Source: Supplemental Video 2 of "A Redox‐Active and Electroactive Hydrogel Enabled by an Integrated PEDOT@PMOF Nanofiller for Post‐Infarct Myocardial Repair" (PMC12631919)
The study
The authors make an alginate hydrogel (AlgMA), graft it with a cell-adhesive peptide, T16 (TAlg), and load it with nanoparticles that have a manganese-porphyrin MOF core with a polydopamine layer (PMOF), with or without the conductive polymer PEDOT. They test the gels on cultured cells and in a rat model of myocardial infarction.

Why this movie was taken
It is one of four videos (S1-S4) of calcium in neonatal rat cardiomyocytes, isolated from left ventricles and seeded on the surface of different hydrogels. Cells are loaded with the calcium indicator Fluo-4 (green, brighter when intracellular calcium rises) and filmed live by confocal microscopy. Single panel, 30 frames. The frames carry no label and the caption does not name the gel; by file order it may be the peptide-grafted gel without nanofiller (TAlg), but this is unsure. The frame interval and the scale of the movie are not stated.

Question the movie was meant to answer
Does intracellular calcium change over time in cardiomyocytes on this hydrogel, and how do the changes in different cells or regions compare in timing and strength?

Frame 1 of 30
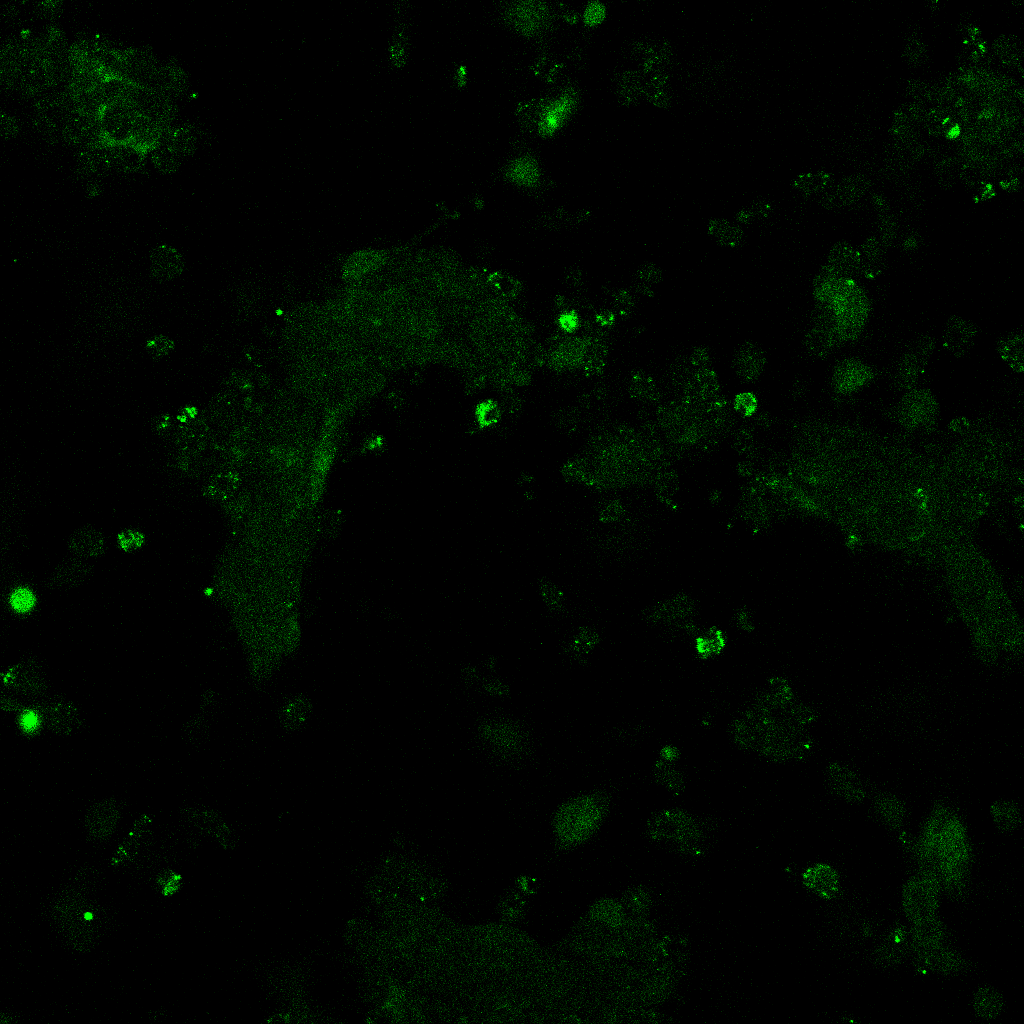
Neonatal rat ventricular cardiomyocytes sit on a soft alginate hydrogel, many of them gathered into multicellular patches separated by gel with little or no signal. In such cells, an action potential normally opens L-type calcium channels, and the calcium that enters triggers a larger release from the sarcoplasmic reticulum through ryanodine receptors. The rise drives contraction; SERCA and the sodium-calcium exchanger then clear it. Gap junctions pass excitation between touching cells, so a coupled patch should flash almost together while separate patches may keep their own rhythm. Fluo-4 will show whether that happens here.

At this moment the large patches, including the arched one in the close-up, are probably at rest between beats: their Fluo-4 signal is low and fairly even, with no bright front crossing them. One frame cannot exclude quiescent cells or a weak transient. A slender strip along the arch's inner edge is brighter, perhaps from thicker or more heavily loaded cells. Scattered round cells are far brighter, some uniformly and others in granules or partial rings. These are probably poorly attached, stressed or dying cells with calcium overload, or dye trapped in organelles; Fluo-4 brightness also depends on loading, so only change over time can identify active cells.

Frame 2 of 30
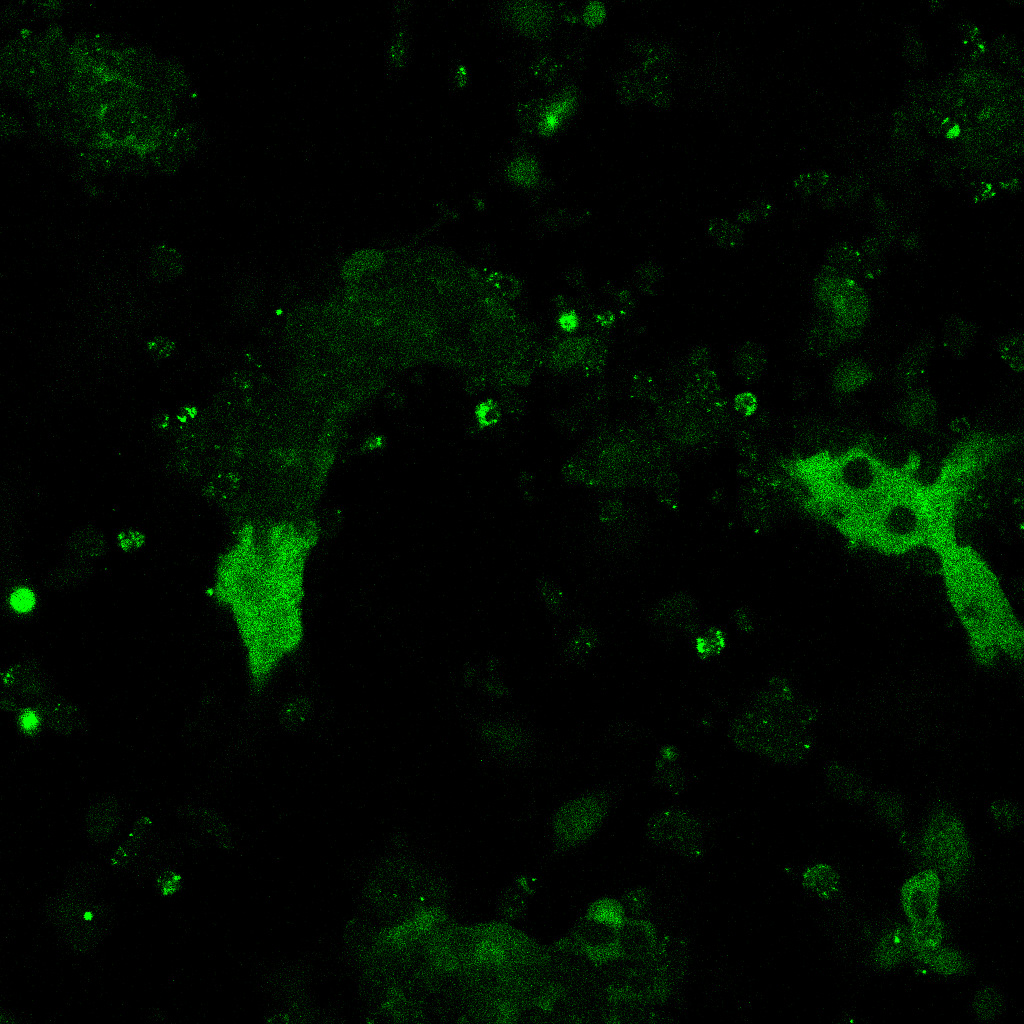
Several cardiomyocyte groups have fired calcium transients since the last frame, which rules out quiescence there. Fluo-4 jumps in the lower limb of the arch and across the branched patch opposite, and rises more weakly in the bottom patch and a small neighbouring cluster. Continuous brightening across several cells suggests gap-junction-coupled excitation, with ryanodine-receptor release filling the cytosol. Round dark areas inside the lit cells were not distinct at rest; they are probably nuclei, where calcium lags the cytosol in heart cells (PMC10705675), though vacuoles or unresponsive cells are possible.

The arch's upper part stays dim above a sharp, nearly level border. This may be conduction block at a cell boundary, or a beat that began partway through a slow line-by-line scan, so the patches' relative timing is uncertain.

The arch's inner strip has dimmed, although the rest of the arch was already at its resting level. Part of its earlier glow was therefore probably a calcium rise of its own; it still slightly outshines its neighbours, which thickness or loading could explain. Most bright round cells are unchanged and are not joining this activity.

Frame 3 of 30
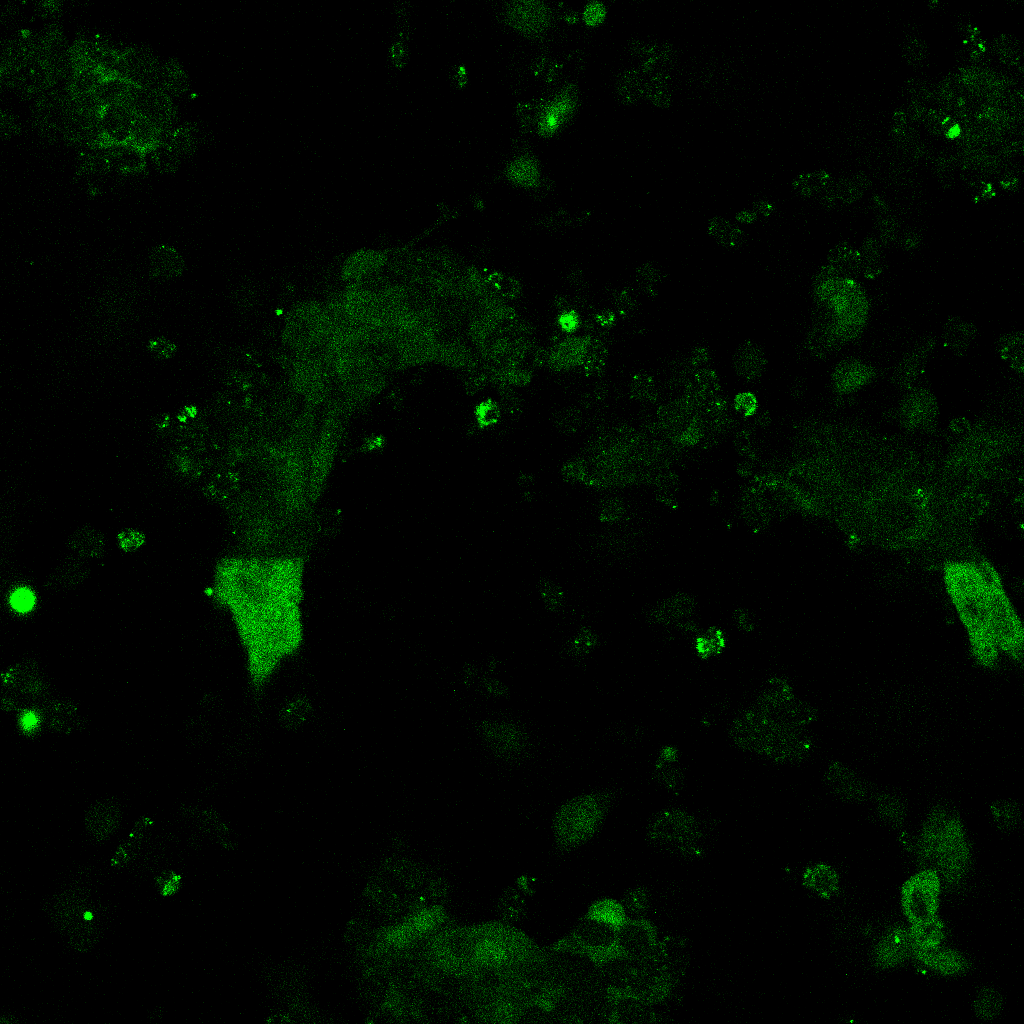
The arch and the branched patch have each relaxed and fired again, so both groups are beating repeatedly. The Fluo-4 rise now begins at almost the same level in both, and in the arch this border has moved since the last frame. A conduction block should stay at its cell boundary, so I now favour a beat starting partway through a line-by-line scan, with the cells above the border recorded before it. The upper arch probably fires too.

On that reading, the two patches began this transient nearly together. In the previous frame, however, the branched patch was already lit at levels where the arch was still dim, so it probably led. One near-coincidence could mean coupling through dim cells, or just independent rhythms drifting past each other.

The branched patch's upper cells have returned to a low, even signal, fitting calcium clearance by SERCA and sodium-calcium exchange. Their dark circles have faded with it, which supports nuclei. The upper arch is slightly brighter, probably with residual calcium from the previous beat.

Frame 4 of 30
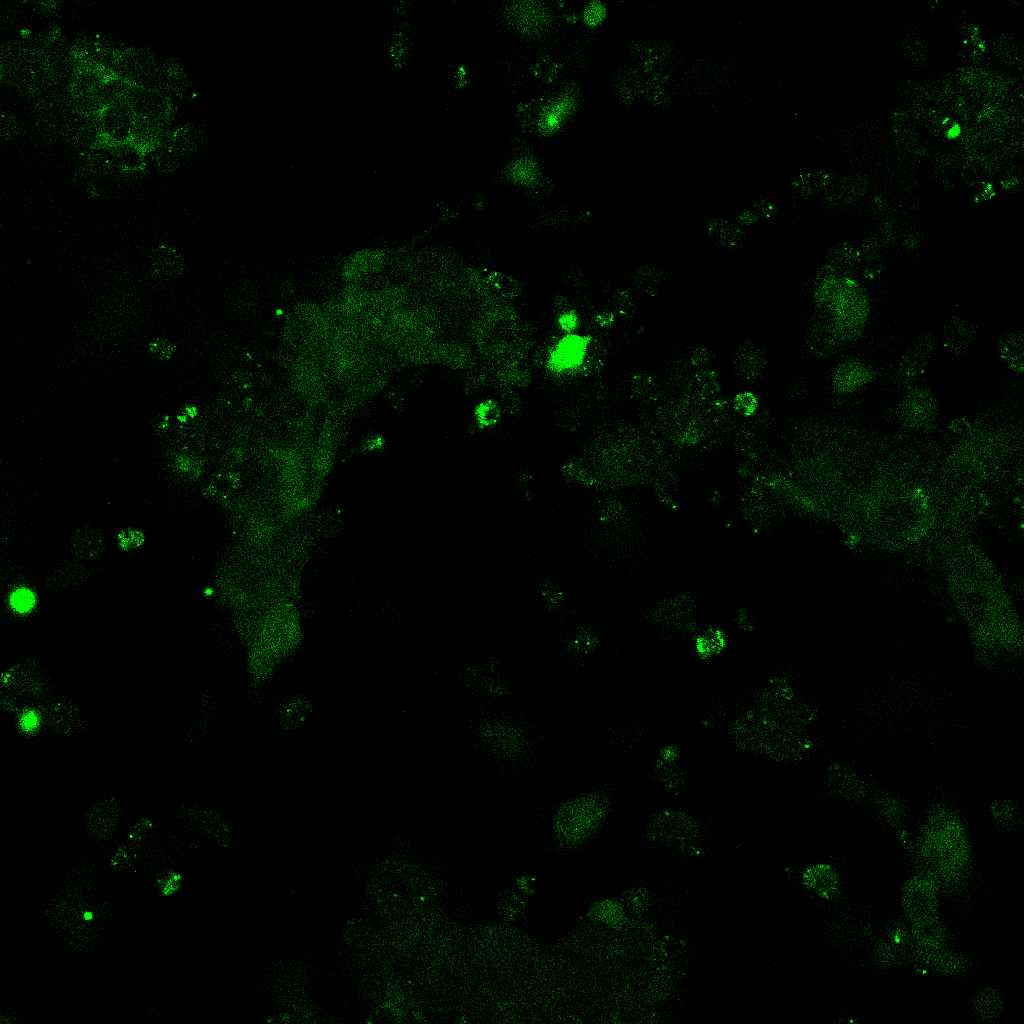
The arch and the branched patch are both between beats, having cleared most of the calcium from their last transient. Fluo-4 falls to a low level in both lower limbs, and no step remains where the arch's border lay, which further favours scan timing over a fixed conduction block. One cell near the arch's tip stays slightly brighter up to its own edge, so it probably clears calcium more slowly or holds more dye. The bottom patch and the ringed cells of the small cluster have also dimmed.

Meanwhile, a single angular cell just beyond the arch's far end rises from moderate to near-saturating Fluo-4. The arch end beside it keeps only the faint glow of a fading beat. On the mid-scan reading, however, the arch's last beat came after its upper part had been recorded, so it falls in the same interval as this cell's rise. The beat may have set the cell off, or the cell may have released its own stores by coincidence, as a calcium-overloaded cell can. Whether it relaxes and fires again should help separate a transient from lasting overload. The round cell touching it barely changes.

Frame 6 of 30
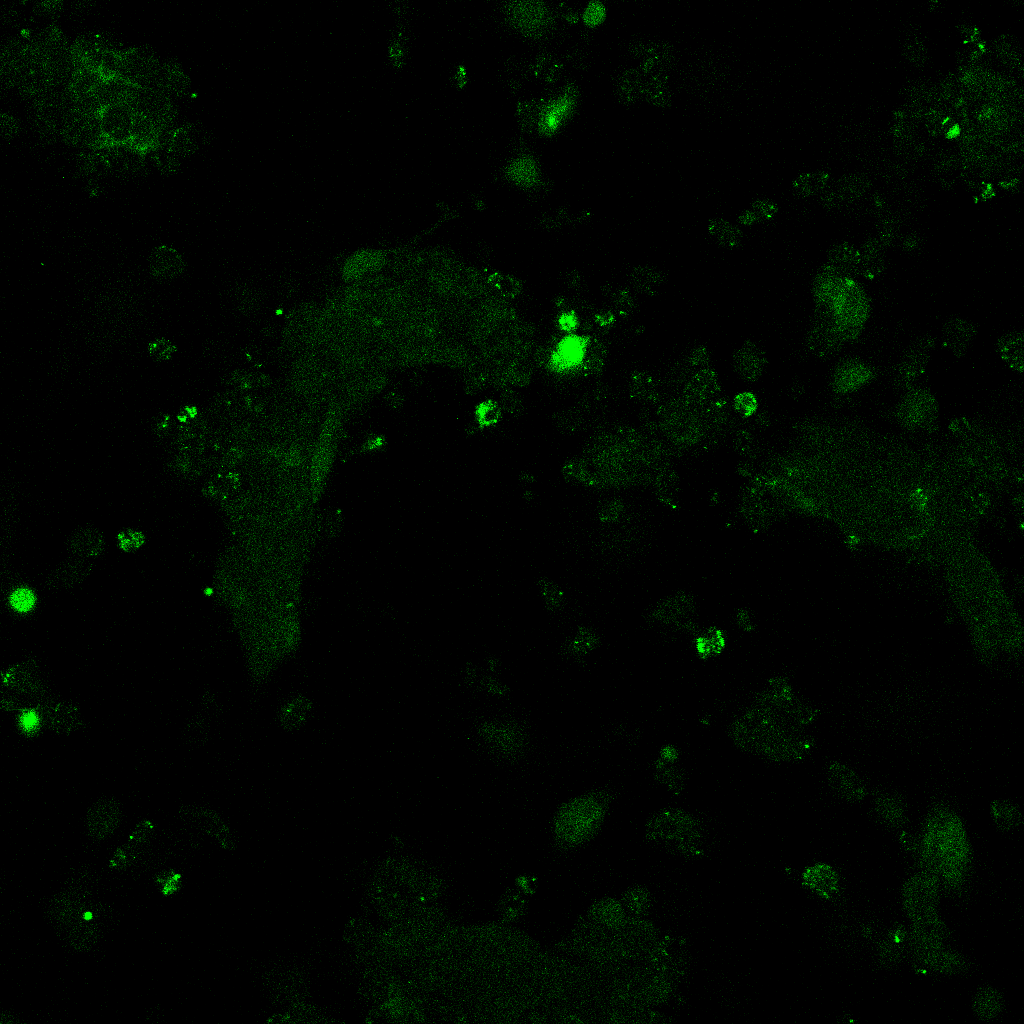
The arch is finishing its diastolic calcium clearance and fires no visible new beat. Its Fluo-4 signal falls first and then levels off at a low value, as expected when SERCA and sodium-calcium exchange return the cytosol to rest. The upper arch fades along with the lower limb, so it was probably carrying the tail of the same transient, which supports the view that the whole arch fires. The branched patch also stays low. After beats in two successive frames, this longer quiet spell suggests an irregular rhythm. A missed beat is unlikely, because the last ones left a glow in the arch that was still visible in the next frame.

The tip cell and a small cell on the bottom patch now nearly match their neighbours, so slow clearance explains them better than extra dye. The arch's inner strip still stands out at rest, so thickness or loading may contribute there alongside its own calcium changes.

The angular cell dims slightly at its margins but keeps a saturated core. Saturation hides how much calcium it is losing, but it holds a high level far longer than a normal beat, as overload or impaired removal would.

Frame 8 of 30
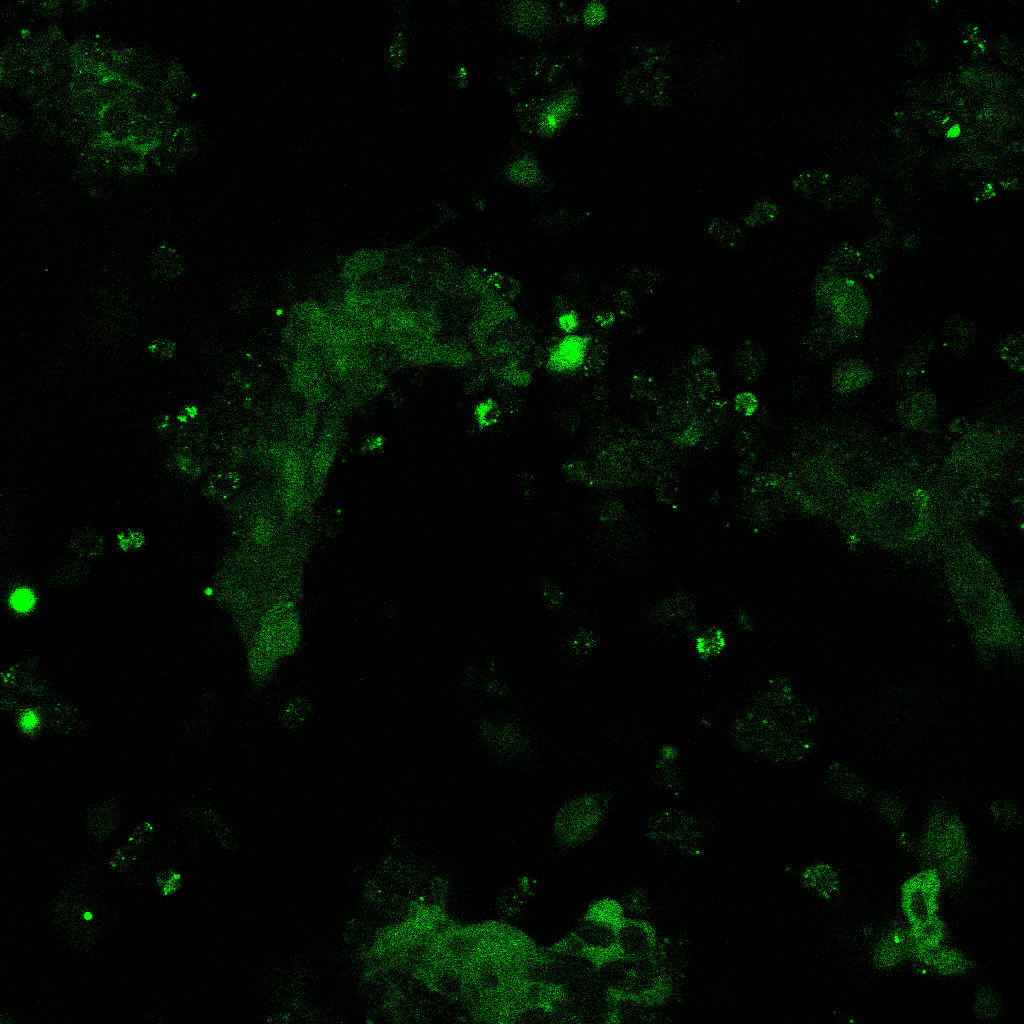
The culture has begun another round of beating and has probably fired twice already. The bottom patch and the small cluster near it first rise to about four times their resting Fluo-4 while the arch and branched patch are still at rest. By now the arch is lit along its whole length, the branched patch more weakly, and the lower groups are as bright as a frame ago. The bottom patch lost its earlier transient within one frame, so a second beat explains its sustained glow better than slow clearance.

The lower groups may truly lead. However, a shared beat beginning after the downward scan had passed the arch would look the same, with the arch now caught during calcium clearance. Its moderate signal without a sharp border fits that. The upper arch's clear rise shows that it does fire, against a fixed conduction block.

The dark centres in the lower groups held signal at rest, so they are more likely lagging nuclei or weakly responding cells than vacuoles. The bottom patch's upper lobe rises only by about half. The arch's tip cell again outshines its neighbours, supporting slower clearance. The angular cell stays close to saturation, still resembling overload.

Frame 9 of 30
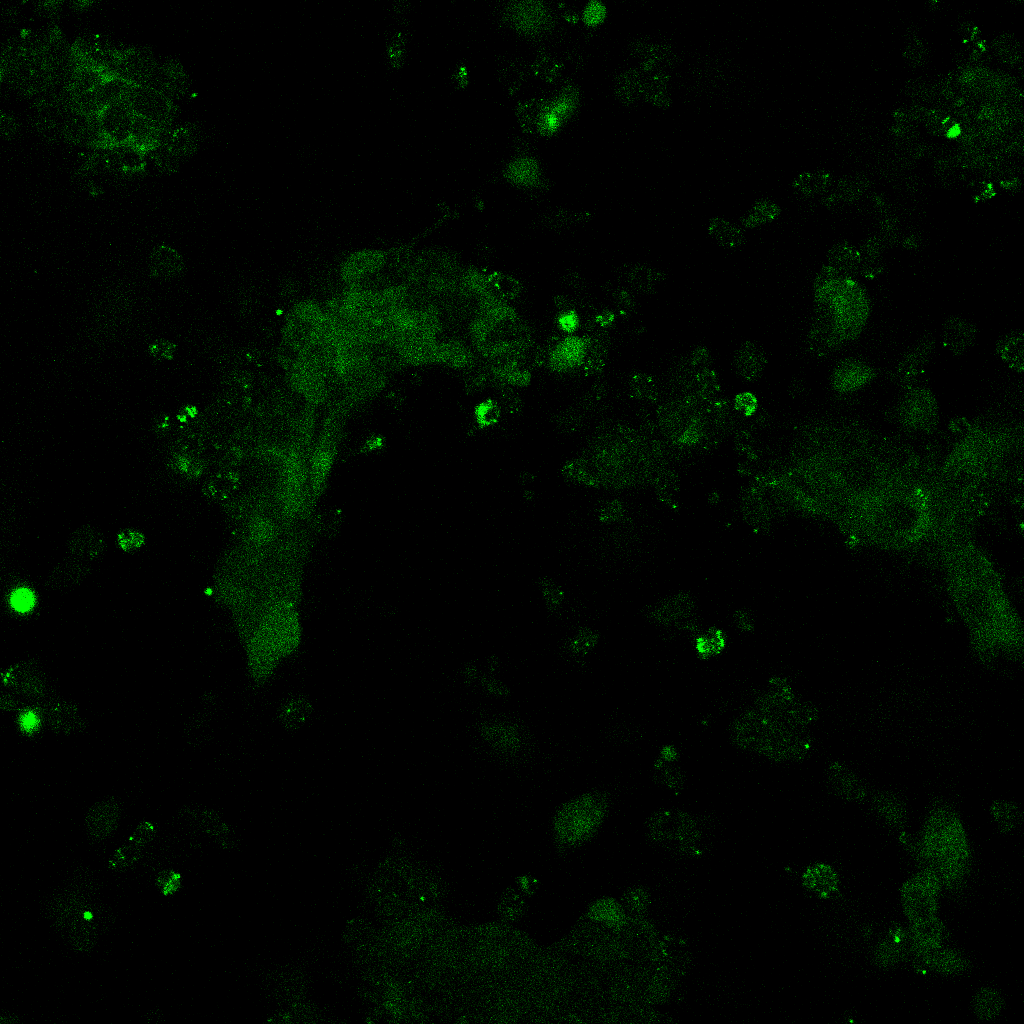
The arch and branched patch have been released again, while the bottom patch and the nearby small cluster relax. Fluo-4 in the two upper groups barely changes from its moderate level, although the arch earlier lost such a glow within one frame; a fresh beat is needed to hold it there. The lower groups' renewed glow a frame ago supplies it: one shared beat, starting after the scan had passed the arch, would show first in the lower groups and then here as the arch's declining calcium. The lower groups, scanned last, have since had longer for SERCA and sodium-calcium exchange to empty the cytosol. So this round probably holds two shared beats about one frame apart, like the pair that opened the movie.

The bottom patch's dark centres and those of the ringed cells fade into an even signal as the surrounding cytosol dims, which favours nuclei that lag the transient.

The angular cell loses its saturated core and dims markedly, while the round cell touching it stays bright. Its calcium removal therefore still works, making a long, slow transient or reversible overload likelier than the lasting overload I suspected.

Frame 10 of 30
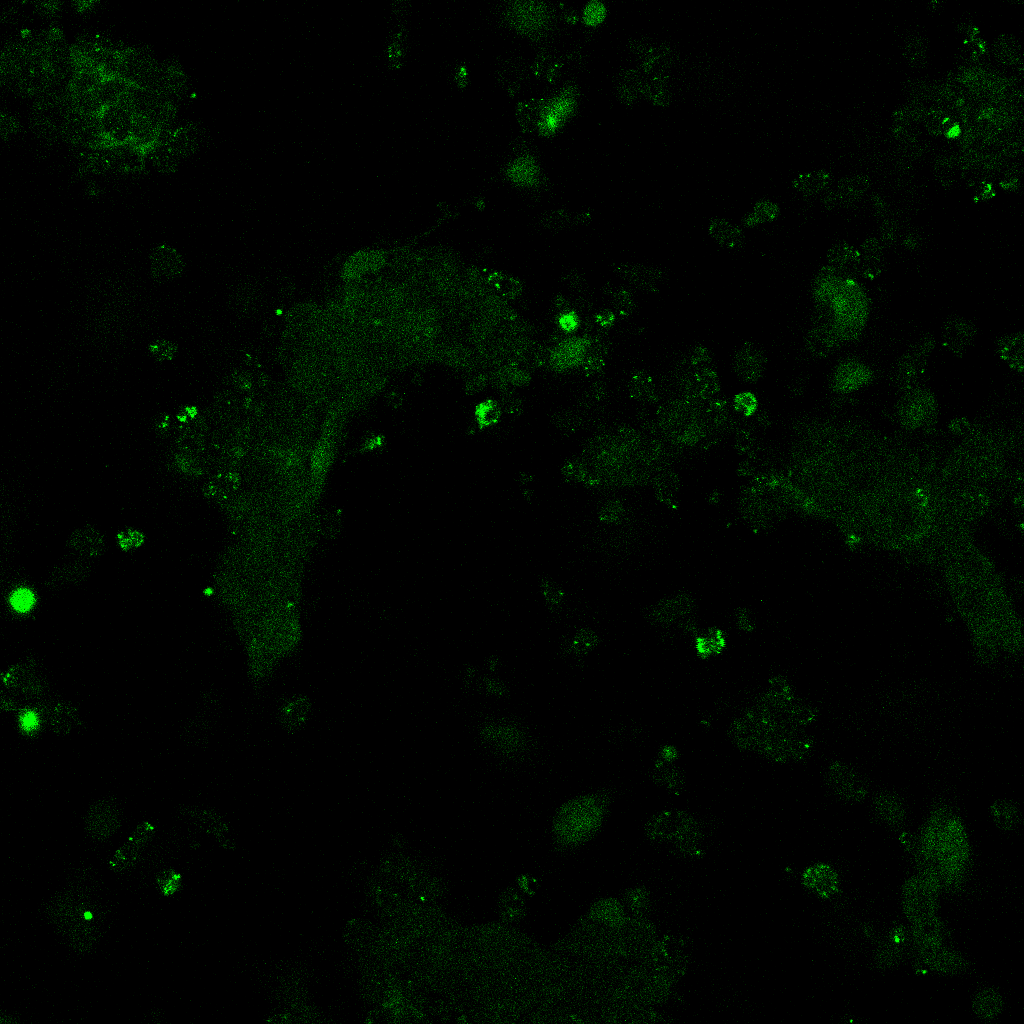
The arch completes its calcium clearance, and the culture is now in a shared quiet spell. Fluo-4 drops along the whole arch, more weakly in the branched patch, while the bottom patch stays low and no group shows a new rise. The arch returns to rest one frame after the bottom patch. That is what a shared late beat predicts, because the downward scan then meets the arch sooner after the beat than it meets the bottom patch. Neither slower clearance nor a separate arch beat is needed.

Within the arch, cells that differed in brightness a frame ago converge to an almost even level, and the tip cell dims nearly to match its neighbours. The differences therefore came mostly from transient calcium, probably because SERCA and sodium-calcium exchange work at different rates in each cell. Part of the inner strip stays brighter than at the arch's previous rest, so lingering or separately released calcium probably adds to any greater thickness or loading there.

The angular cell fades a little further, so its recovery is continuing. Most granular and saturated round cells hold steady, still outside the beating.

